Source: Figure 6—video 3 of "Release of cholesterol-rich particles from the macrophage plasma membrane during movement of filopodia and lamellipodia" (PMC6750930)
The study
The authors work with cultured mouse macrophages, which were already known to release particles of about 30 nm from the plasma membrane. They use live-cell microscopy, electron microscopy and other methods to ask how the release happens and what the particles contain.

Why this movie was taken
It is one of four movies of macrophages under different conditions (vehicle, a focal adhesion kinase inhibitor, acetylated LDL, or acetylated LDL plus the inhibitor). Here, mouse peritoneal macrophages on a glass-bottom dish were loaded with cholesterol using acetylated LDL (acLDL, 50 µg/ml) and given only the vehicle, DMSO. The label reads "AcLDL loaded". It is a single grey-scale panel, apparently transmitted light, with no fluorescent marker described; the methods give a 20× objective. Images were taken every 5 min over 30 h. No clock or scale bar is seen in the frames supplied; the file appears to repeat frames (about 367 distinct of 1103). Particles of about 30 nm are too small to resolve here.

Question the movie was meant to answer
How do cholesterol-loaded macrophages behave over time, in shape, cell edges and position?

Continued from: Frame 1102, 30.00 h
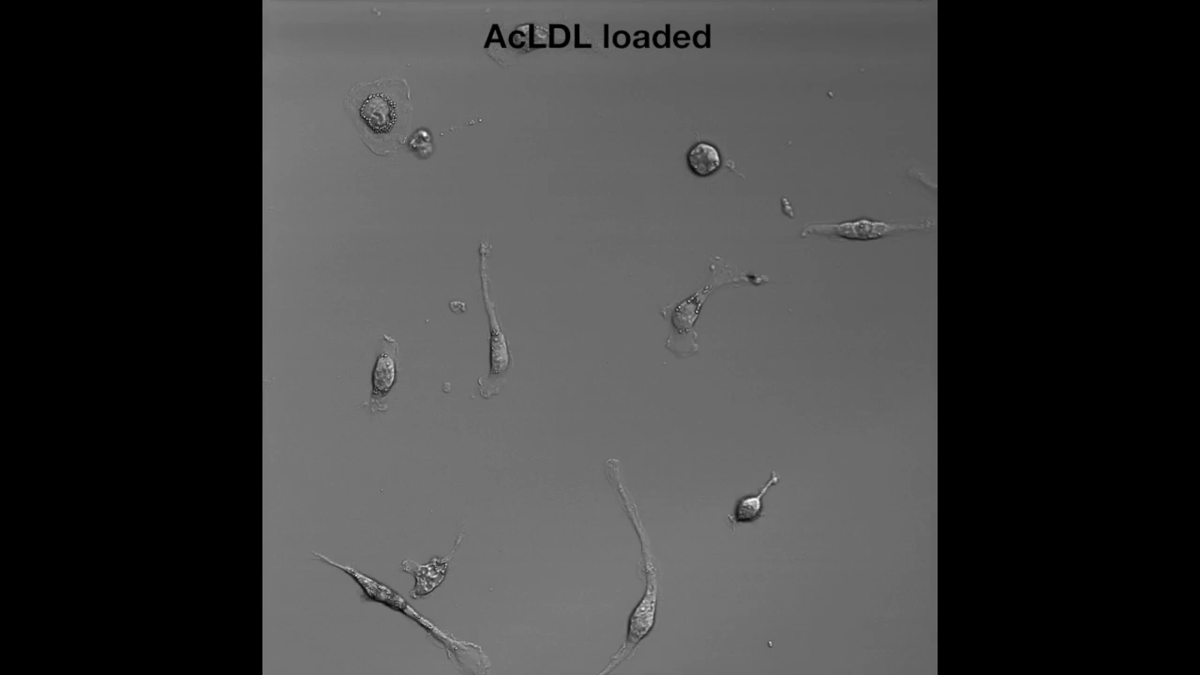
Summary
Macrophages crawl by assembling actin at a front, gripping the substrate, contracting, and releasing rear adhesions; here only the resulting shapes and movements are visible. From the start, these cholesterol-loaded cells extended and withdrew lamellae within about one imaging interval. By 0.65 h a lagging tail had released, and a long strand joining two cells snapped between about 1.25 and 1.31 h. One cell reversed at 2.4–3.1 h, and at 4.7–5.0 h the strand's upper partner reeled in a granular body on a fine thread. Through 8.75 h several cells crossed much of the field, and some encounters coincided with changes of course. From 13 h onward, and commonly by 29 h, cells shuttled along their own axes: the rear fanned into a lamella, cytoplasm flowed into it, and the old front became a tail. Competition between two adhesive ends probably drives this, with contraction moving the body. A new lamella was not sufficient, since the right-hand cell's sheet collapsed at 29.54 h. Not all cells travelled: the vacuole-rich cell stayed put, flattening early and rounding up after about 27 h. One cell collapsed within one imaging interval near 23.4 h, probably dying, but most survivors were still remodelling at 30 h.

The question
The loaded macrophages remain motile and changeable for 30 h. They alternate between compact, bipolar, branched and tailed shapes; their edges ruffle, fan, collapse and leave fine threads; and their positions range from nearly fixed to field-crossing. Tail release and strand parting (0.65–1.3 h), field crossing (by 8 h), reversals (13.24–21.66 h) and the last hour show this best. The movie answers the descriptive question clearly for these cells, but only partly overall: many leave the field, and identities across long gaps are less certain. Cells in the vehicle-only sister movie also change shape and extend processes while many hold their positions, so remodelling is not unique to loading, and one field of each cannot show that loading alters motility. Particle release cannot be seen; threads and tails are only possible sources.

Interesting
1. Reversals usually begin with a new lamella at the rear. In one, the front met a neighbour's tail before the rear fanned (13.0–13.24 h); in others no neighbour was in view. Internal competition between ends could set turning, and contact could tip it. I am fairly confident of the order, less of the mechanism. Test: image actin, myosin II and adhesions together, then locally activate Rac or inhibit myosin.

2. Dark granules crowd the tail neck of migrating cells and ring the body of spread ones (8.75, 25.42 and 30.00 h). Cargo may be excluded from the thin front and carried with the body. The pattern is clear; granule identity is not. Test: label neutral lipid and lysosomes during migration, and compare unloaded cells.

3. The collapsed cell remains beside a spread macrophage for over six hours without visible engulfment, and the granular body reeled in at 4.7–5.0 h is also left uneaten. Both may lack "eat-me" signals, or these cells may be poor at engulfment; two cases support neither strongly. Test: annexin V and a viability dye, then feed labelled apoptotic cells to loaded and unloaded macrophages.

